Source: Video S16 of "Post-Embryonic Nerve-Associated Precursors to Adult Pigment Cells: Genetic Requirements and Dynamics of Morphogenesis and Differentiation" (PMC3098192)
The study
The authors ask where the precursors of adult melanophores (black pigment cells) reside in zebrafish larvae, and which genes they need, using markers, dye labelling, mutants and time-lapse imaging during the larval-to-adult change of pigment pattern.

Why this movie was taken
It is one of the time-lapse movies comparing pigment cell behaviour in wild-type and mutant larvae. It shows the posterior tail of a kita mutant (kita b5, presumptive null) carrying Tg(mitfa::GFP). GFP, shown in greyscale, marks cells of the melanophore lineage and precursors of melanophores and iridophores; differentiated melanophores contain dark melanin. Iridophores can reflect light and xanthophores autofluoresce weakly, so not all brightness is GFP. Red labels mark body and fin. Single panel, epifluorescence. By the general methods, explanted trunks were imaged every 20 or 30 min for 18–24 h; the exact timing of this movie is not given, and there is no clock or scale bar.

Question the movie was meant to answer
How do the melanophores and the GFP-labelled cells in the tail of a kita mutant behave over time?

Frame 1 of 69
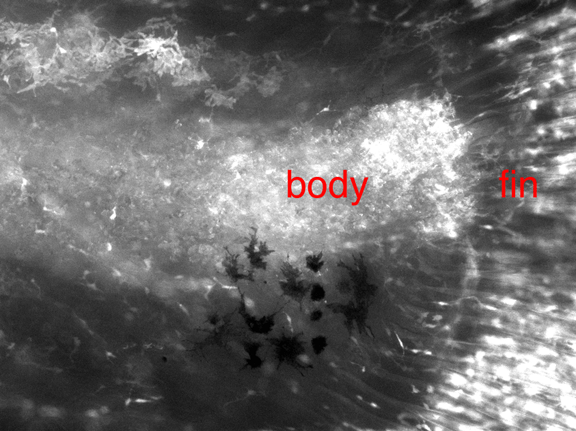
In the larval tail, neural crest-derived pigment cells are being rearranged into the adult pattern. From other work, adult melanophores arise from precursors, many associated with peripheral nerves, that switch on mitfa, spread to the skin and make melanin. Kita, a receptor tyrosine kinase activated by Kit ligand, normally supports the migration and survival of this lineage (shown for embryonic melanocytes in PMC1781495). This tail lacks functional Kita, so the movie asks whether its melanophores and mitfa::GFP cells can still move, hold their shape and survive.

About fifteen differentiated melanophores sit in one ventral cluster near the fin base, while the rest of the flank in view is almost free of melanin, apart from a small dark body trunk-ward of the cluster and a few thin dark branches at the dorsal edge of the bright sheet. Several extend branched, melanin-filled arms; a neighbouring row is compact and rounded. That rounding could mean melanosomes gathered at the cell centre, retracted processes or early death, and one frame cannot decide.

Scattered small, bright, elongated or branched cells along the flank and near the fin base are probably GFP-labelled precursors, so the lineage is not absent. The dense bright sheet over the mid-body and the lacy dorsal patches probably include iridophores, with reflection as well as GFP, and possibly xanthophores. Bright cells and streaks in the fin lie along the rays, but their identity is uncertain.

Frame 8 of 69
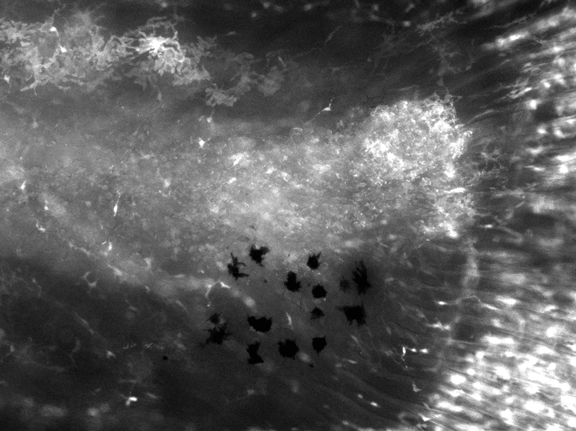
The mutant's melanophores have drawn their melanin inward. Nearly all the cells that had branched, melanin-filled arms are now compact and denser, while their centres have hardly moved, and the dark area of the cluster falls by about a fifth. The first image is held for seven frames, so this happens in a single step between the first image and the next. The large dark mass nearest the fin now resolves into separate upper and lower bodies, so it was probably overlapping cells.

Melanosomes gathering along microtubules toward the cell centre would explain this. In other fish melanophores it takes minutes and follows falling cAMP, for example after noradrenergic or MCH signalling. Wild-type melanophores in another movie of this study also contract after the first image, so explanting or the imaging conditions are a likelier trigger than Kita loss. Retraction of the processes themselves is also possible, because melanin shows only where the pigment is. A few specks remain near former arm tips, perhaps pigment left behind, but no cell has clearly broken up. The row that was already compact persists, making imminent death a less likely reading of its rounding.

Several small, probably GFP-labelled cells have reshaped: one on the flank has elongated and others near the fin base have changed their processes. They remain active without Kita, although sustained migration is not yet evident.

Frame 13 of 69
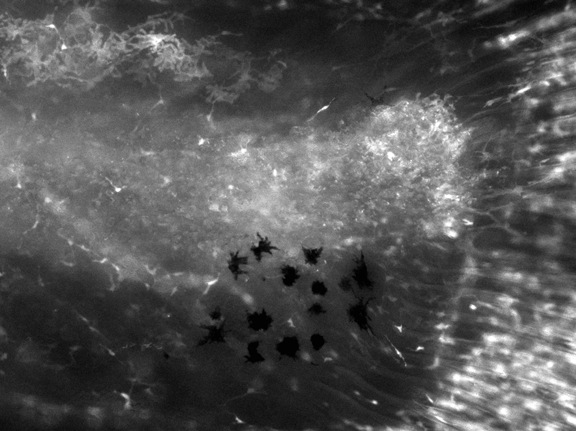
Some melanophores are sending melanin outward again, so the earlier inward gathering was at least partly reversible and not a collapse. The cell nearest the fin base steadily becomes spiky and elongated, and the uppermost cells regain pointed arms, while a lower neighbour rounds further. Such mixed behaviour suggests that each cell regulates its own melanosome transport or process extension; melanin alone cannot separate the two. The upper cells all shift slightly dorsally together, by less than a cell width and partly with the tissue around them, so this is not one cell crawling past its neighbours. At the dorsal edge of the bright sheet, the thin dark branches that were faint from the start stand out better, probably as a melanophore disperses pigment or comes into focus.

The probable GFP-labelled precursors change faster. Near the fin base, a bright cluster separates into a stretched, beaded cell and a rounded one that soon puts out processes again. Another elongated cell shifts fin-ward and rounds up. Rounding could precede division or death, but neither is shown. A mid-flank cell also shifts dorsally and branches.

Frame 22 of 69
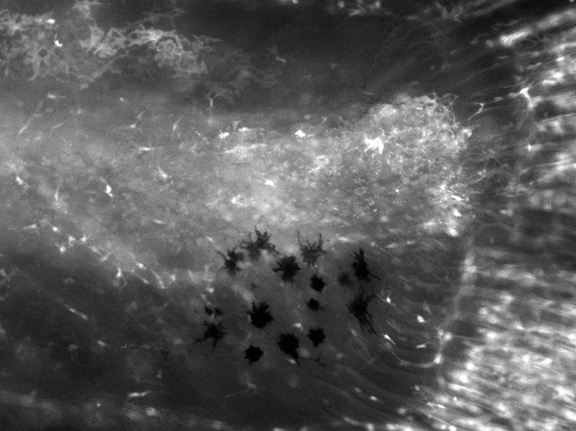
One small melanophore on the trunk-ward side of the cluster, marked by the authors' arrow, probably divides. It first compacts into a smooth, round body, then its melanin forms a dark ring around a paler centre, and by the end two small dark bodies sit side by side in its place. That sequence fits mitosis: the cell rounds, the spindle region excludes melanosomes, and the pigment is shared between daughters. Fragmentation during death remains possible until both bodies are seen to spread. If it is division, a melanized cell can still proliferate without Kita.

Its neighbours continue individually. The upper cells and those nearest the fin extend finer arms, one upper cell looking paler as its pigment spreads, while a lower cell rounds up. Their centres barely move, so the cluster holds.

The probable GFP-labelled precursors remain more dynamic: near the fin base the stretched, beaded cell shortens, and others change shape and position. A bright rounded cell in the fin disappears, through movement, focus change or death.

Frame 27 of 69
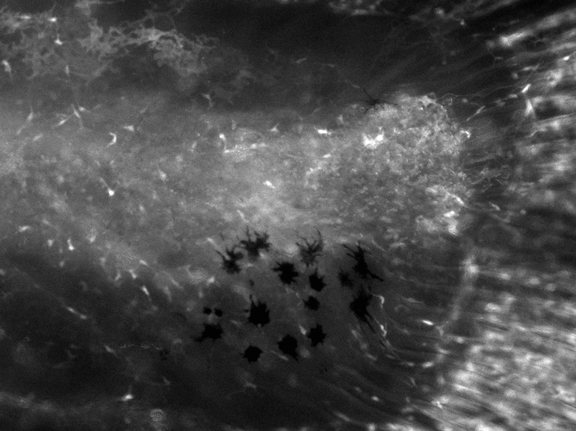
The probable division has progressed: the dark material on the trunk-ward side of the cluster is now two compact, similar-sized bodies with a clear gap between them, where earlier they were irregular and close to their spiky neighbour. An even, lasting split fits daughter cells sharing melanosomes better than fragmentation, but neither has spread yet, so survival is unproven.

The other melanophores hold their positions while reshaping. The upper cell nearest the fin sends arms dorsally and fin-ward, its lower neighbour's ventral arms look shorter, and a small mid-cluster cell turns from blocky to pointed. Without Kita, they still remodel processes or redistribute melanosomes, but do not disperse. At the dorsal edge of the bright sheet, the thin melanophore darkens at its centre, probably by gathering pigment or coming into focus.

Near the fin base, two probable GFP-labelled precursors stretch into curved, beaded strands beside the melanophores. A third changes from rounded to spindle-shaped and shifts slightly fin-ward, consistent with short-range crawling, possibly guided by local tissue.

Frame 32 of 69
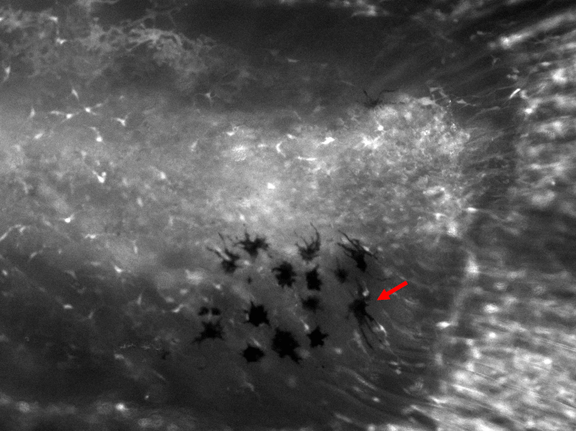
The melanophores keep remodelling in place, with no sign of leaving the cluster. The two probable daughters remain separate but are now flatter and less smooth, which suggests they are beginning to respread and favours division over fragmentation, though neither has long arms yet. A lower mid-cluster cell broadens as it disperses pigment or extends processes, and the upper cell nearest the fin sends arms dorsally and trunk-ward while losing its fin-ward one. The arrowed melanophore below it has a smaller dark body with long, thin ventral arms. Its pigment may be shifting into processes, but the frames show neither division nor breakup.

The probable GFP-labelled precursors are more mobile. Beside the arrowed melanophore, the curved strand gives way to compact bright bodies. Nearby, a spindle-shaped cell advances fin-ward, then slows at the fin base, so short-range migration persists without Kita. Farther ventrally, another cell rounds up and dims, through death, focus change or loss of GFP. Trunk-ward flank cells now have star-shaped processes.

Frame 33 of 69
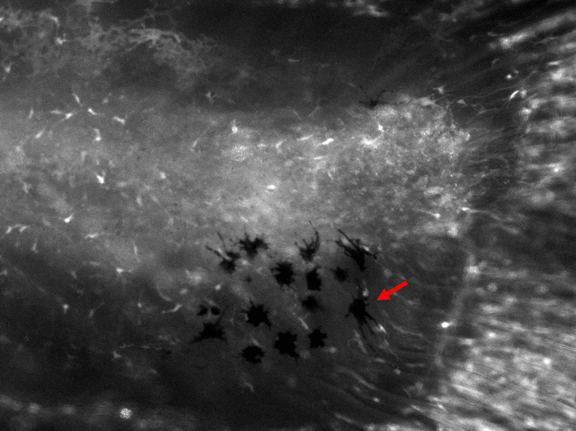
Over this single interval the melanophores make small shape changes and hold their places. The arrowed cell regains a broader, darker centre as its ventral arms become somewhat shorter and less distinct, so some melanin has probably moved back inward or the arms have begun to retract. This weakens any reading of the earlier thinning as breakup. A large melanophore at the cluster's lower edge also looks more compact. The two probable daughters remain distinct but are rounder again and sit closer together, so the respreading suggested earlier is not established and their fate is still open.

At the fin base, the small, probably GFP-labelled cell that had advanced fin-ward is now more compact and much brighter, consistent with rounding up, which could precede division, a pause in crawling or death. Farther dorsally near the fin base, another bright cell now shows a long trunk-ward process, either newly extended or brought into focus.

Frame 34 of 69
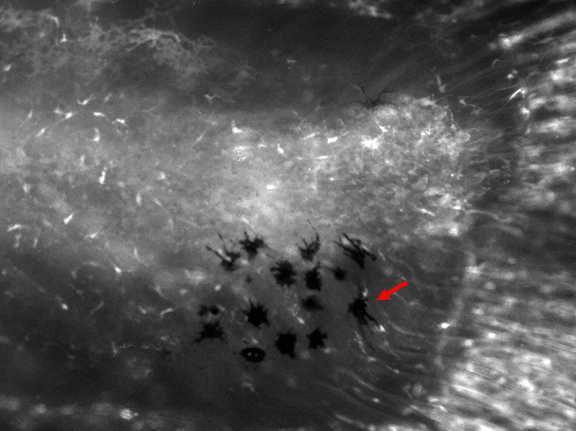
A second melanophore, at the ventral edge of the cluster, may be entering or completing mitosis. Its body has become a smoother oval, and two small pale spots separated by a dark bridge have appeared in its melanin within one interval. Spindle poles or newly separated nuclei that exclude melanosomes would produce this, and it resembles the pale-centred stage before the earlier probable division. A melanophore with two nuclei that is simply redistributing pigment could look the same, as could early vacuolation in a dying cell, so the test is whether two bodies separate.

The earlier probable daughters are again flatter and ragged-edged, nearly touching, so their shape fluctuates and lasting respreading is still unproven. The arrowed melanophore keeps its place while its ventral arms rearrange.

The probable GFP-labelled precursors stay active. Near the fin base, the one with a long trunk-ward process is apparently now a short spindle displaced trunk-ward, consistent with crawling along that process. The compact cell at the fin base has neither split nor broken up.

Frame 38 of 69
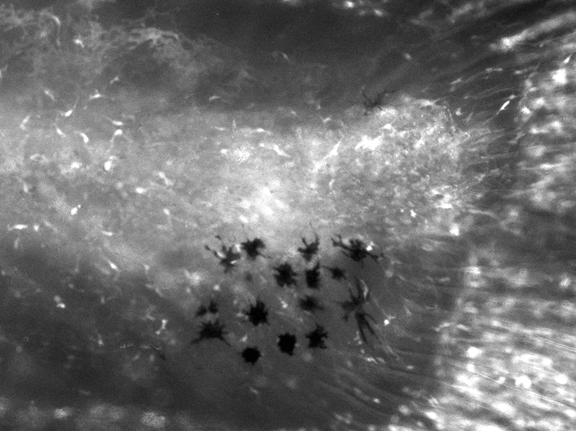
The arrowed melanophore probably divides, the second to do so. A round pale centre first opens in its single dark body while its long arms stay out, as when melanosomes are kept away from a spindle or nucleus. One interval later the body is pinched at a narrow waist, and by the end it has become an upper, paler, star-shaped mass and a lower mass with long ventral arms, almost disconnected. This cell was one compact body earlier, so two overlapping cells drawing apart is a poorer explanation, though a clear gap is still needed. Unlike the first division, it does not round up fully.

The possible mitosis at the cluster's ventral edge does not end in division. That melanophore loses both pale spots within one interval, briefly becomes broad and ragged, then contracts into a single compact body. Zebrafish melanophores are often binucleate (PMC6588384), which would explain the spots. The first pair of probable daughters remains as two small, pointed bodies close together.

Beside the arrowed cell's ventral arms, a faint bright strand beads and breaks into several round dots, probably a GFP-labelled cell fragmenting as it dies. The bright fin-base cell instead stretches fin-ward into a thin, dimmer, branched form, so its rounding was reversible. Kita loss leaves protrusive activity intact, and rounding alone does not predict death or division.

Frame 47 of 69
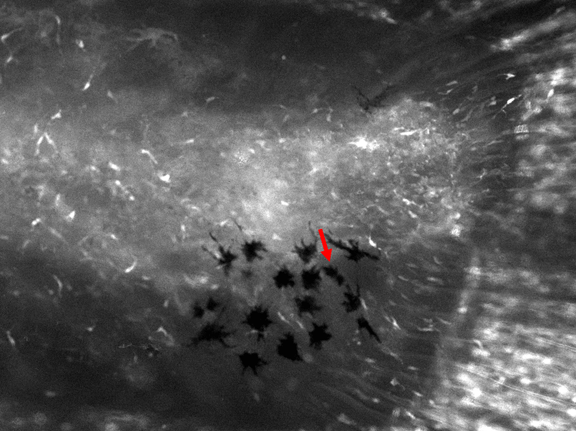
Melanophore division continues without Kita. The formerly arrowed cell is now clearly two: a gap opens at its waist, the long upper arms shorten, and the upper and lower bodies draw apart, the lower one keeping its ventral arms and becoming a spindle. Coming after a pale-centred stage and a pinched waist, this fits sister cells better than overlapping neighbours.

A third small melanophore, just trunk-ward of the fin-most cells and now arrowed, probably divides too. It loses its short arms and becomes a compact teardrop, its melanin forms a ring around a pale centre, and two adjoining dark bodies then replace it. This repeats the first division, with melanosomes excluded from the spindle region and then shared out. The latest pair has not clearly separated or spread, so death by fragmentation is not excluded. The first pair persists as two small bodies. The lowest melanophore reverses its rounding and becomes spiky, so it was not dying.

Between the upper melanophores, a pale speck grows larger and holds more pigment than at the start, perhaps a cell beginning to make melanin, although focus contributes. Probable GFP-labelled precursors keep changing shape: a rounded one touching the uppermost fin-ward melanophore becomes a spindle, and another nearby stretches out. The small round dots left by the fragmented cell do not move.

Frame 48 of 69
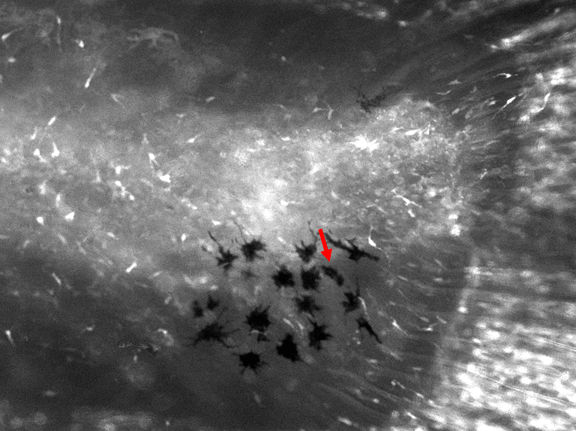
The newest probable daughters do not move apart over this interval. Under the arrow, the two adjoining dark bodies now read as one ragged, elongated mass with only a faint notch, so the daughters may still be pressed together after mitosis, or the cell may not have completed division. The first pair remains as two distinct bodies, now with short points, and the second pair, nearest the fin, stays separated, which suits surviving daughters better than fragments. The other melanophores keep their places, and the broad one below the first pair shows longer, finer arms. At the central large melanophore, a thin bright strand crosses the ventral lobe, so the dark patch beyond it is probably partly covered, not shed.

The probable GFP-labelled precursors change more. On the trunk-ward flank, a forked, inverted-V cell gives way to two compact bright bodies, either by division or as overlapping neighbours separating, and several elongated cells shorten. Beside the uppermost fin-ward melanophore, a precursor extends a longer dorsal process. Without Kita, protrusion and retraction continue.

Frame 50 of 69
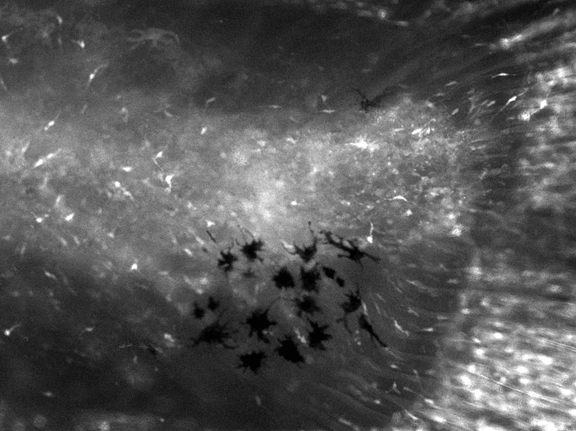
The newest probable division now completes its visible split. The ragged mass in the middle of the cluster narrows at its notch, then becomes two compact bodies with a clear gap, so the daughters were probably still joined late in cytokinesis. The fin-ward body is smaller, perhaps from uneven melanosome sharing or orientation; until both spread, survival is unproven. Both earlier pairs persist.

Other melanophores extend arms or move melanin into them without leaving the cluster. The upper sister of the second pair gains a long ventral arm while the lower one lengthens fin-ward, and the central large melanophore gains a thin dorsal, fin-ward arm. Its ventral patch is now continuous with the body, supporting the view that it had been covered. The most trunk-ward upper cell compacts, leaving pigment along its former dorsal arm.

On the flank, the two compact probable precursors give way to one elongated shape, weakening the earlier suggestion of division; they may be overlapping neighbours. Near the fin base, a branched precursor shortens into a crescent, so remodelling continues without Kita.

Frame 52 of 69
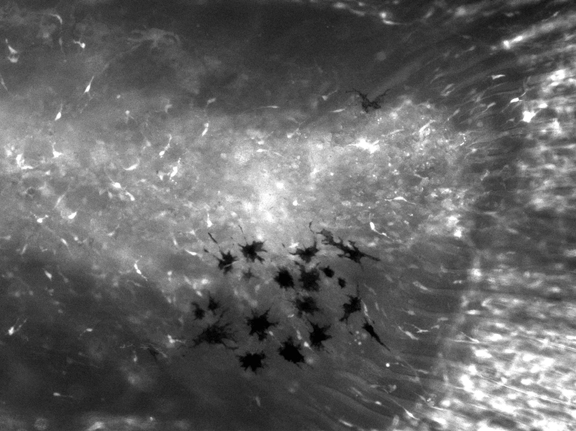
The newest probable daughters keep separating, which fits completed cytokinesis; the fin-ward one is still very small and round, so its survival remains uncertain. The first pair grows more short arms, especially the dorsal member, strengthening the case for living daughters that are respreading. The sisters of the second pair also draw apart: the upper one empties or retracts its ventral arm, and the lower one pulls its rear fin-ward as a spindle, as if starting to crawl. The dorsal melanophore opens into a branched V, probably dispersing melanin. Between the upper melanophores, the pale pigmented speck now shows as a faint star with short arms, probably a small new or weakly melanized melanophore.

Among probable GFP-labelled precursors, one beside the uppermost fin-ward melanophore reverses its polarity: its body moves into the former dorsal process while a new process extends fin-ward and ventrally, as in crawling. A flank cell above the cluster stretches from compact to elongated.

Next to the lower sister, the small round dots left by the earlier fragmentation are unchanged, and a blurred brighter spot joins them. Dots that neither move nor put out processes are better read as debris of a dead cell than as living precursors.

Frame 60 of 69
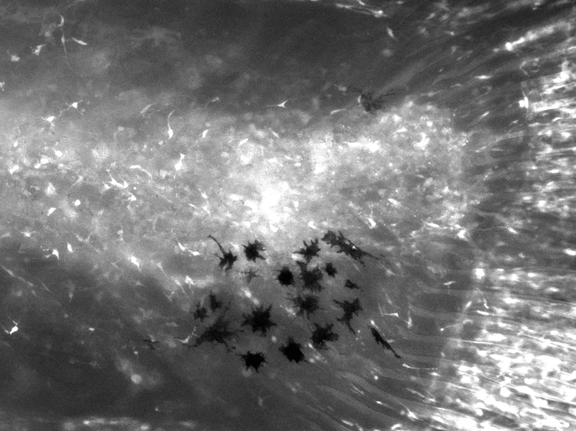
Both members of the newest probable division now behave as living daughters. The small fin-ward one, round at first, becomes angular and elongated and shifts fin-ward, widening the gap from its sister. The first pair also grows paler and more branched. With the sisters of the second pair now well apart, three melanized cells have probably divided and respread without Kita.

The lower sister of the second pair moves ventrally and fin-ward as an intact spindle, covering about a third of its length. Because both its rear and its front advance, this is probably true crawling, and a partial exception to the picture of melanophores only reshaping in place. The rest of the cluster holds its positions.

Melanin transport remains reversible: the dorsal melanophore first gathers its pigment into a dark centre, then opens into a pale fan. The most trunk-ward upper cell's dorsal arm is again continuous, so the pigment along it probably lay in a process that never retracted. The upper fin-most melanophore spreads into a paler, mottled sheet with a few round bright gaps.

Probable GFP-labelled precursors keep reshaping, including branched cells near the fin base, with no widespread loss.

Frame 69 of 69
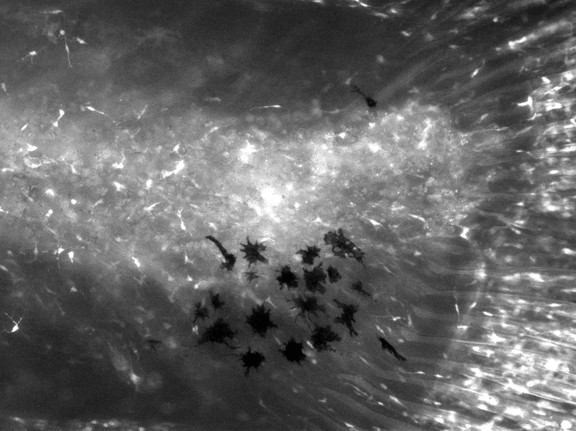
Local migration continues without Kita. The lower sister of the second pair moves farther ventrally and fin-ward by about a third of its length, its rear and front advancing by similar amounts, so the whole spindle translates as a crawling cell would. At the fin base, a probable GFP-labelled precursor lying along the body axis first rounds, then stretches dorsoventrally and glides ventrally as a spindle, suggesting that it repolarizes before migrating.

All three probable daughter pairs persist, so the cluster now holds about eighteen well-melanized cells. The newest fin-ward daughter becomes paler and spiky and shifts farther fin-ward while its sister broadens, strengthening the case for surviving, respreading cells.

Other melanophores remodel in place. The dorsal one converts from a pale fan to a compact body with a single arm late in the interval, and the broad cell below the first pair also compacts and darkens, through inward melanosome transport or process retraction. The upper fin-most melanophore loses its fin-ward arm, and the round bright gaps in its pigment enlarge. These may be spaces between processes with bright cells beneath, or vacuoles in a stressed cell; it has not broken up.

Overall, this mutant's remaining melanophores survive without clear loss, and some probably divide, but few travel. The clustering may reflect limited dispersal, which needs the wild-type comparison.

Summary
Pigment cells in this tail are melanized melanophores in one ventral cluster and mobile, probably mitfa::GFP-positive precursors. They remodel without Kita, which in other work supports this lineage's migration and survival. No clock is shown; the first image is held for seven frames, so the movie holds 62 intervals, about 21 h at 20 min.

Between the first image and frame 8 most melanophores gather melanin inward. Wild-type cells in another movie of the study do the same, so explanting or imaging is a likely trigger. From about frame 9 they reverse this individually, through melanosome transport, process extension or both. Three melanophores probably divide, each marked by an arrow: a small trunk-ward one (frames 18–22), a fin-most one (35–39) and a mid-cluster one (45–50). All three daughter pairs persist to frame 69. After its division, the lower fin-most sister crawls ventrally and fin-ward, mostly from frame 50 onward, covering nearly its own length.

Precursors continually extend, round up and respread. Some crawl short distances, most clearly near the fin base.

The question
The movie answers partly. The melanophores mostly stay in their cluster, changing shape and melanin distribution (frames 1, 27, 34, 69). None clearly dies, and their number in the cluster rises from about 15 to 18 through three probable divisions. A small pale speck among them also gains pigment and becomes a faint star (frames 23–52), possibly a newly melanizing cell. Only one melanophore clearly travels. Probable GFP-labelled cells are more active, and rounding is often reversible (frames 33–38). One near the arrowed melanophore probably dies, breaking into round, motionless dots (frames 34–38). Others dim or vanish (frames 22, 32) for unknown reasons. Bright cells on the flank do not become fewer overall; more are visible at the end than near the start, although focus and brightness changes contribute.

Kita is therefore not absolutely required for protrusion, short-range movement or probable melanophore division. One mutant tail without a matched wild type or tracked cells cannot show whether migration, survival or precursor number is reduced.

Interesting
1. Melanized cells probably divide: a pale centre opens in the melanin, then two bodies separate and respread, three times in one cluster. In other work, melanophores normally stop dividing as they mature and are often binucleate (PMC6588384); the ventral cell with two pale spots (frame 34) that did not split may be one. Differentiated cells might thus partly compensate for few recruits. I am fairly confident of the divisions. A nuclear marker such as H2A-mCherry, or EdU labelling, would test them, with wild-type division rates for comparison.

2. Neighbouring melanophores gather and disperse melanin out of step after an initially shared gathering. Each may differ in cAMP signalling or microtubule transport. The asynchrony is clear, but its cause is a guess. A membrane reporter would separate transport from process retraction; noradrenaline or forskolin, with live cAMP imaging, would test signalling.

3. The lacy dorsal network fades, mostly by about frame 36, while flank cells become brighter and crisper. Uniform bleaching is thus unlikely, but a shift of focus from the dorsal surface to the flank would produce it. Otherwise iridophores or xanthophores could be retracting, dying or changing reflectivity. Confidence is low. Confocal stacks with pnp4a and aox5 reporters plus a death marker would distinguish these.

